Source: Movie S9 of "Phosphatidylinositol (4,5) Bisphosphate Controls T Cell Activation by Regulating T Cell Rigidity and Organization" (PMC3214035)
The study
The authors change the amount and location of the membrane lipid PIP2 in primary mouse T cells, mainly by overexpressing the enzymes that make it (PIP5K isoforms), and test how this affects the T cells' response to antigen presenting cells (APCs).

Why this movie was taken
It is one of a set comparing actin in control and manipulated T cells. In vitro primed 5C.C7 TCR transgenic T cells express actin-GFP (reports actin) and overexpress non-fluorescent PIP5K β. They are mixed with CH27 B cell lymphoma APCs carrying 10 µM MCC agonist peptide, at 37°C. One time point every 20 s, 39 frames, so roughly 13 min; no clock or scale bar is visible. The paper describes DIC on top and a top-down maximum projection of GFP below (rainbow false colour, blue low to red high), but the frames seen here show only a grey, DIC-like view. No label says which cell is which.

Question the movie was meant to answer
When a PIP5K β-overexpressing T cell meets an APC, how does its shape change, and where and for how long does actin accumulate?

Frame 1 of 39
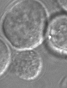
T cell activation depends on a physical junction: the 5C.C7 receptor recognises MCC peptide on MHC class II of a CH27 B cell, and signalling then recruits actin assembly to the contact. In other work on such couples, actin pushes the T cell to spread over the APC within a minute or two, forming a broad, actin-rich interface, and the actin then retreats to the rim or subsides. PIP2 probably tunes this process, because it tethers the cortex to the membrane through ERM proteins, regulates actin nucleators and cofilin, and is the substrate from which PLCγ makes IP3 and diacylglycerol. Extra PIP5K β should raise PIP2, which could boost actin assembly or stiffen the cortex and hinder spreading.

At the start, several cells are already crowded together. The largest, smooth-outlined cell is probably a CH27 APC, and the smaller, granular, rounded cell abutting it is the likeliest T cell, though size alone cannot settle this. The smaller cell meets its large neighbour along a fairly wide front yet remains round elsewhere, with no obvious lamellipodium or trailing uropod, so it may be newly coupled or merely touching. Actin-GFP is not visible here, so DIC reports shape but not where actin accumulates.

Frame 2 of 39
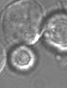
The small presumed T cell shows no clear spreading over its large neighbour in this first 20 s. It remains beside that cell but now looks compact and nearly circular, where before it met the neighbour along a broad, flat front. If this is real, the cortex is pulling the cell into a sphere, as a tense actomyosin shell would, and the contact has narrowed instead of growing. High PIP2 could contribute by strengthening ERM attachment of membrane to cortex, but that is a guess.

A change of focus is an equally good explanation: a bright ring and dark halo have appeared around the cell, and the right-hand neighbour's look has changed too, so the smaller diameter cannot be read as shrinkage. The large cell's lower side has also changed outline, tapering beside the small cell, which could reflect deformation at the contact or a different optical plane. The wide front in frame 1 therefore cannot yet be taken as a stable synapse.

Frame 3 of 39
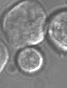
The small presumed T cell still sits against its large neighbour without spreading over it. It stays almost perfectly round, with no lamellipodium or flattened front, so nothing here shows actin pushing the membrane over an APC. Its clearer edge and slightly larger outline suggest that the compactness in frame 2 was mostly focus, which weakens my idea of cortical contraction, though the roundness itself persists.

The small cell has also moved along the large cell's underside, farther than the surrounding cells shifted together. Such sliding suggests a loose attachment not yet anchored by integrins and actin, but passive rolling or a push from the neighbour would look the same.

The large cell changes shape more: its flank is straighter, and its lower part reaches down beside the small cell. B lymphoma cells can be deformable and motile, but this activity makes the identity of the T cell less certain.

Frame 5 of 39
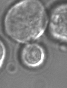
The large cell pulls in the lower lobe that had reached beside the small presumed T cell, and within 40 s it is nearly round. Its underside is first straight along the small cell, then convex. Contraction of its actin cortex as an exploratory extension was withdrawn would explain this. It also weakens any reading of that lobe as the start of a lasting synapse, though the cell's identity remains unsettled.

The small cell stays spherical, with no flattened front or lamellipodium. In the last 20 s it moves with the large cell's retreating edge while nearby debris barely moves, and a small notch now interrupts the large cell's margin where they meet. The pair may be held at a narrow adhesive spot, less loosely than I proposed, but the right-hand neighbour shifts the same way, so the clump may simply be drifting together. The small cell's narrower interior and thicker rim fit a focus change better than contraction.

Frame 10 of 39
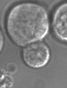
The small presumed T cell now converts its narrow touch into a broad, close junction, the first change here that resembles real coupling to an APC. Within 20 s of the last note its top draws up against the large cell. Over the next minute that side flattens along the neighbour while the rest stays round. By the end the interface spans most of the small cell's width, and the large cell's underside is flattened or slightly indented there. The last step coincides with a focus jump, which exaggerates the cell's growth, but the flattening began earlier.

Integrin adhesion, with actin pushing membrane along the APC after TCR signalling, would probably produce such a front; adhesion alone, or the deformable large cell moulding itself to a stiffer partner, could too. The persistent contact weakens my loose-sliding idea. No lamellipodium is visible, but the round rear says little about PIP2, because T cells normally retract the uropod after meeting an APC [PMC4865508]. Actin itself remains unseen.

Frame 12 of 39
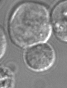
The junction holds and tightens over these 40 s, so the pair now behaves like a real cell couple. The dark gap still visible along part of the contact closes, and the two membranes run together as one sharp boundary that ends in a crisp corner on each side. The contact keeps about the same share of the small cell's width, roughly 70%, and the cell's larger, paler-rimmed look is mostly focus. This is consolidation more than further spreading.

The boundary is close to straight, bowing by no more than a few per cent of its length. An interface between adhering cells curves toward the lower-pressure partner, so the two cells' pressures are probably nearly matched, and nothing here marks the small presumed T cell as the stiffer one or points to a cortex strengthened by PIP2.

The large cell also bulges beside the contact, leaving a step in its flank next to the right-hand neighbour. This could be its own cortical activity or displaced cytoplasm. The small cell still shows no lamellipodium or uropod, and actin remains unseen.

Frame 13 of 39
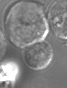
The couple remains joined, and its synapse-like contact neither spreads nor peels apart during these 20 s. The boundary still runs nearly straight between two distinct corners and spans a similar share of the small presumed T cell. That persistence through another focus change supports real adhesion, probably integrin-based, and the round rear still shows no uropod or lamellipodium.

The large cell is the more changeable partner: the step in its upper flank smooths out, leaving a blunt, angular bulge beside the junction. Its cortex may be relaxing or redistributing tension, although focus could sharpen the angle. Most of the clump shifts together, so this displacement is not evidence that the T cell is migrating.

The granular body near the couple abruptly becomes saturated and glowing. A dying cell or debris changing orientation or focus could do this, but nothing links it to T cell activation, and it does not report actin-GFP.

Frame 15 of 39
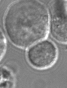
The large cell gains a second partner as its right-hand neighbour comes to rest against its flank, while its junction with the small presumed T cell holds. Within the first 20 s the dark space between the two larger cells closes, and most of their facing sides run together as one boundary that persists to the end of these 40 s. The large cell's angular bulge is still visible at first, then flattens into a straighter flank, so pressure from the neighbour is a likely cause, with cortical relaxation as an alternative. Adhesion between lymphoma cells, or crowding, would bring them together; this need not be a synapse.

The small cell's contact neither grows nor peels. Both corners persist, and the nearly straight boundary still spans about two thirds of its width. Roughly two minutes after the front flattened, adhesion seems stable, probably integrin-based, but any actin pushing the membrane outward at the rim has not won further area. The rear remains round, without a uropod.

The granular body's glow has vanished, so it was probably optical, not a change in that body.

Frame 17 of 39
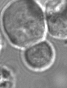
The large cell stays joined on two sides, to the small presumed T cell and to its right-hand neighbour, whose side lies flattened along a nearly straight shared boundary. The neighbour slides up the large cell's flank over these 40 s, away from the small cell, yet their contact survives, so it is probably adhesive or held by crowding. Sliding of this kind suggests a boundary between deformable cells that is not tightly anchored, and it need not be a synapse.

The small cell's junction neither lengthens nor peels, and its rear remains round as the couple shifts while nearby debris stays put. Adhesion therefore survives rearrangement of the clump. Near one corner the boundary splits into a faint double band, probably a tilted interface seen partly face-on and not a new lamellipodium. The large cell's opposite flank straightens too, consistent with tension redistributing through its cortex, though focus has changed.

A coarse, bright, out-of-focus body also enters above the two larger cells, with a dark shadow around it. Another cell settling onto the clump is likely.

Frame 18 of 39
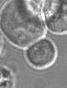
The couple pivots as a unit over these 20 s without loosening its junction. The contact tilts by roughly ten degrees, yet keeps both corners, nearly the same length and a straight course while nearby debris stays put. A bond that survives turning is probably integrin-based adhesion spread across the interface, and the tilt could come passively from the rest of the clump, because the larger cells move upward together. The small presumed T cell's rear stays round, with no uropod or lamellipodium to suggest it is driving the movement.

The faint double band near one corner has resolved into a single thin line, which supports a tilted interface over a new lamellipodium.

The right-hand neighbour keeps its contact with the large cell as they move, though its lower flank rounds away from the junction more obliquely. The bright, coarse texture above spreads down over the top of this contact; an overlying cell fits best, with membrane folds as an alternative, and it does not report actin-GFP.

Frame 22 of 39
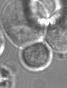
The right-hand neighbour extends or slides down the large cell's flank and comes up against the small presumed T cell, turning the couple into a three-cell junction. Its lower edge first descends slowly, with medium still between it and the small cell. Within the last 40 s it drops quickly, leaving only a thin dark line along the small cell's upper right side. That gap means a second adhesive contact is not established. Active cortical protrusion, rolling or crowding could all explain the approach.

As the neighbour arrives, the small cell shifts sideways away from it by a fraction of its width, so it was probably pushed. Its junction with the large cell survives, with both corners and nearly the same length, and mostly reverses its earlier tilt. The adhesion thus withstands a push, but still without spreading, uropod or lamellipodium.

Above the two larger cells, the bright texture becomes a thick, folded mass that moves down in the last 20 s. An overlying, ruffling cell is likely, and it could itself be a T cell.

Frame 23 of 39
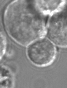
The small presumed T cell now appears to adhere to both larger cells, wedged between them. The dark line that separated it from the right-hand neighbour gives way to a single thin boundary, and its top becomes an angular peak where the three cells meet. Adhesion on both sides would produce this shape, though the thinner rims show that focus has changed too. The large cell and small cell move together toward the neighbour, reversing the small cell's recent displacement, so it is still carried with the clump. Its original junction keeps both corners and does not lengthen, and the rear stays round.

Higher up, the two larger cells partly separate: a dark wedge opens along their boundary as the overlying folded mass withdraws upward. This contact is thus weaker than the small cell's junction. Beside the three-cell corner, the bright spot becomes a coarse granular patch on the large cell's side, probably folded membrane or a small ruffle; without the GFP view, actin accumulation there cannot be claimed.

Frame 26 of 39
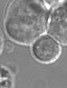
The small presumed T cell extends its second contact, so it is now held almost symmetrically between the two larger cells. Its boundary with the right-hand neighbour lengthens by roughly a fifth over this minute, until it covers nearly as much of the small cell's outline as the first contact, and the dark crevice at its outer end closes. Adhesion zippering outward would explain this, helped by the small cell's drift toward the neighbour. Actin-driven spreading is possible, but the smooth round rear and lack of lamellipodium give it no support.

The original junction tilts more steeply yet keeps its length and both corners, which suggests that the new contact is not gained at its expense. If the small cell is the T cell, it may be engaging two APCs, though adhesion alone needs no TCR signal.

The wedge between the larger cells narrows but leaves a slit, so that contact remains incomplete. The granular patch at the three-cell corner disappears as focus changes; it was probably an out-of-plane membrane fold, weakening my suggestion of a ruffle there.

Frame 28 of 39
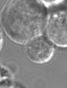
The small presumed T cell's second contact becomes harder to read, but it is probably tilted and not lost, while the original junction holds. The cell first stays closely joined to the right-hand neighbour, though a faint parallel band appears along that boundary. In the last 20 s the small and large cells shift away together, a dark band appears along the second contact, and the neighbour's flattened side turns convex. The band lies just inside the small cell's rounded outline, and the neighbour's edge still meets that outline. A similar dark halo appears at the same moment along the neighbour's free edge, where there is no contact to open. The neighbour has therefore probably changed height, so that the two cells now touch along a slope.

The two larger cells do draw apart, as a dark wedge widens between their flanks. The original junction keeps both corners and nearly its length, and arches into the large cell most clearly in the first 20 s, as if the small cell's side were briefly the higher-pressure one. Its rear remains round, without a uropod, so movement of the clump and not T cell crawling probably shifts these contacts.

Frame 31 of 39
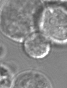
The large cell begins to peel away from the inner end of its junction with the small presumed T cell. As the two larger cells separate along their shared flank, the dark wedge between them widens down to the small cell, and the corner where all three met comes apart. The junction keeps its outer corner, but by the end it covers roughly a quarter to a third less of the small cell's outline, which now faces the open gap with a strip of its top. The small cell thus bridges its two partners. A pull on a junction whose adhesion is weakest at its edge would do this, with the large cell's cortex rounding up behind it.

The right-hand neighbour first slides down past the small cell, with the dark band still between them. Both then rise together, and by the end a blurred, overlapping boundary replaces most of the band, leaving a notch at the outer edge. The neighbour's free edge carries the same dark halo throughout, so any real gap was narrow at most. Still no uropod or lamellipodium appears.

A new large, smooth cell enters from below and approaches the round rear without touching it; drift could explain its arrival.

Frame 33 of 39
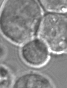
The small presumed T cell secures a continuous second contact and is again wedged between both larger cells. The blurred boundary with its right-hand neighbour resolves first into one sharp line, then lengthens as that neighbour slides down past it. This front is now clearly the longer one, covering almost half as much again of the small cell's outline as the original junction, which stays shortened. A strip of the small cell between the two contacts still faces the gap between the larger cells. Attachment has thus shifted from one partner toward the other, and I cannot call the original adhesion the stronger.

Crowding probably drives much of this. In the last 20 s, another large cell descends against the neighbour's flattened top, the clump moves downward while debris barely shifts, and the wedge between the two larger cells narrows, closing at its upper end. The small cell is carried toward the newcomer below without touching it. A dark crescent lies inside the small cell along the second contact, probably where its rounded side slopes beneath or above the neighbour. Its free surface stays round, with no uropod or lamellipodium, so adhesion plus compression explains the wider contact better than actin-driven spreading.

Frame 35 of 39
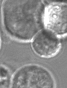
The adhering group is displaced and the large cell deforms, while the small presumed T cell holds both junctions. It drifts only slightly at first; in the last 20 s it moves quickly upward and toward the right-hand neighbour, by about 40% of its own width, and the neighbour rises too. Its original junction steepens by about 10–15° and sharpens into a thin line, no shorter than before the move. The second contact also survives, which supports adhesion at both faces and not just compression. The dark crescent inside the small cell still follows that contact, as an interface sloping in depth would.

The large cell's far flank shifts much less than its corner with the small cell, and its rounded underside becomes straight and broader. The junction probably transmits a pull that stretches this soft cortex, though spontaneous reshaping is possible. The gap between the larger cells widens, then is obscured as the neighbour's flank turns intensely bright, an optical edge or membrane fold that does not report actin-GFP.

The newcomer below rises too but stays separate. The small cell's round, uropod-free rear suggests it is being carried, not crawling.

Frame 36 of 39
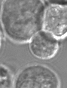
The small presumed T cell keeps both junctions as the group partly reverses its last movement, carrying the small cell downward and back toward the large cell's side. The original junction retains its corners, slope and nearly its length, so adhesion again survives displacement.

The right-hand neighbour's lower edge, nearly straight before, now bulges as a lobe past the small cell. Their boundary becomes S-shaped, with the small cell still domed near the three-cell peak but flattened or slightly dented toward the outer end. Local cortical relaxation in the neighbour, or compression from above, could push out this lobe. The dent weakens my picture of a uniformly stiffer T cell, but a thick bright rim there makes it unclear whether the contact truly lengthens.

The large cell's underside becomes rounder, as a soft cortex would if a pull eased. The neighbour's glare shrinks to a thin line, supporting an optical cause. The newcomer slides sideways, still separate, and the small cell's rear remains round, without a uropod.

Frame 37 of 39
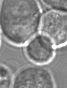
The small presumed T cell keeps both junctions as crowding packs the group more tightly. The cell above descends with the right-hand neighbour, whose lobe disappears. Its S-shaped boundary with the small cell becomes one smooth arc bulging into the neighbour and appears a tenth to a fifth longer, while the original junction keeps its corners and its present, shortened length. Adhesion zippering under compression is the likeliest explanation. The dent I noted in frame 36 was brief, so it should not count against a stiffer small cell.

The dark crescent inside the small cell sharpens into an arc roughly parallel to the second contact, enclosing a lens-shaped zone. It has followed this contact since the neighbour pressed down about 100 s ago, so a tilted interface where the two cells overlap in depth is more likely than an internal boundary such as the nuclear edge. It cannot be read as actin.

The larger cells come together along most of their flank, leaving a small space at the top. The small cell is carried almost onto the newcomer, yet its rear stays round, with no uropod or lamellipodium; thicker bright rims show that focus has changed too.

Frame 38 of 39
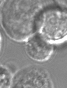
The right-hand neighbour now appears to round up and lie partly over the small presumed T cell, so their second contact is a sloping overlap more than a side-by-side wall. In 20 s its lower edge becomes a thick, bright curve across the small cell's upper side, about where the lens-shaped zone lay. This favours overlap in depth over a nuclear edge, and means part of the lengthening I credited to zippering in frame 37 may have been projection. Whether this contact loosens cannot be judged, because a large focus change blurs the boundary.

A broad dark band also reappears between the two larger cells, consistent with recoil of the neighbour's cortex after compression, though focus could exaggerate it.

The original junction persists between its corners but looks fainter and somewhat shorter, with no clear peeling. The small cell rises with the large cell's underside and keeps its distance from the newcomer. Its still mostly round free surface, without uropod or lamellipodium, suggests it is again carried.

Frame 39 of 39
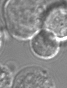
The small presumed T cell ends the movie still joined to both larger cells. Its second contact, blurred in frame 38, resolves into one thin, continuous boundary arching into the right-hand neighbour, so that junction had not been lost. The overlap I inferred there was probably much smaller than it looked, exaggerated by focus, though a pale patch near the contact's outer end may be a remnant. The original junction steepens as the small and large cells shift together toward the neighbour. It still has both ends but now spans less than half of the small cell's width, against about 70% soon after coupling. The dark band between the larger cells narrows but remains, and the newcomer below stays separate.

The original contact has thus lasted nearly ten minutes since it flattened, through repeated jostling, losing length at the inner end while the second contact became the longer. Integrin adhesion is the likeliest basis, with no sign of sustained spreading. The missing uropod is expected of a T cell stopped on an APC, so it cannot be credited to PIP2. Without the GFP view, neither PIP5K β's effect nor where and how long actin accumulates can be judged, and the T cell's identity remains presumed.

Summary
T cell activation requires a junction with an APC, where receptor signalling, integrins and actin normally widen and stabilise the contact. PIP2 probably tunes membrane-cortex attachment and actin assembly; PIP5K β itself tends to sit at the pole away from the APC [PMC4865508].

For the first 1.5 min, the small presumed T cell touched the large presumed APC without clear coupling, while the APC extended and withdrew a lobe. By 3:00 the small cell's front had flattened, and by 3:40 a sharp, corner-bounded junction was established. It survived pivoting and pushing for the remaining 9–10 min. The right-hand large cell settled against the APC by 4:20, came down beside the small cell at 7:00 and was in contact with it by 7:20. From 9:00 that second contact was hard to read, probably because it was tilted, and by 10:20 it was a continuous line.

The first junction did not keep its size. It spanned roughly 70% of the small cell's width from 3:40 to 7:00 and about 60% around 8:20. It lost a further quarter to a third between 9:00 and 10:00, as the two larger cells drew apart, and then stayed near half the width or less. The free surface stayed round, without a lamellipodium or uropod, so crowding probably moved the cell.

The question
The movie answers the shape question partly and the actin question not at all. If the small cell is the T cell, as its size relative to the APC suggests, it changes from nearly round (frames 3–5) to flattened along one APC (frames 10–12), then to wedged between two larger cells (frames 23–39). It never envelops either. In the control movie (S8), the T cell arrives elongated, but it too becomes round and uropod-free within about two minutes of coupling, and its contact spans about 65–75% of its width before falling to about 55%. The contact share and round rear here are therefore close to the control. The clearer difference is the start, where this cell is already round and the control cell is polarised, but one couple of each cannot show an effect of PIP5K β. Without visible GFP, neither the site nor the duration of actin accumulation can be judged, and TCR triggering is not shown.

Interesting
1. The first junction shortens from about 80° to 57° of the small cell's outline while the second grows from about 70° to 80° or more (frames 26–39), so the total attached outline changes little. The small cell may be redistributing limited adhesion between partners, or separation of the larger cells may peel one side. Confidence: moderate for the shift, low for the cause, because focus varies. Test: image LFA-1 and TCR in 3D, using isolated triplets with one or both APCs peptide-loaded.

2. The first interface is nearly straight for minutes (frames 11–22), then at times bows into the large cell (clearest in frames 26–27). The bow appears only after the second cell wedges in, so compression may raise the small cell's pressure, perhaps with PIP2-dependent cortical tension. Confidence: low, because the bow is small and varies with focus. Test: measure tension by micropipette aspiration in control and PIP5K β cells, with ERM inhibition.

3. The large cell extends and withdraws a lobe before coupling (frames 3–5). The presumed APC may actively shape early contact, or the identities may be reversed. Confidence: moderate for the movement, low for its role. Test: label both cell types and inhibit APC actin before mixing.

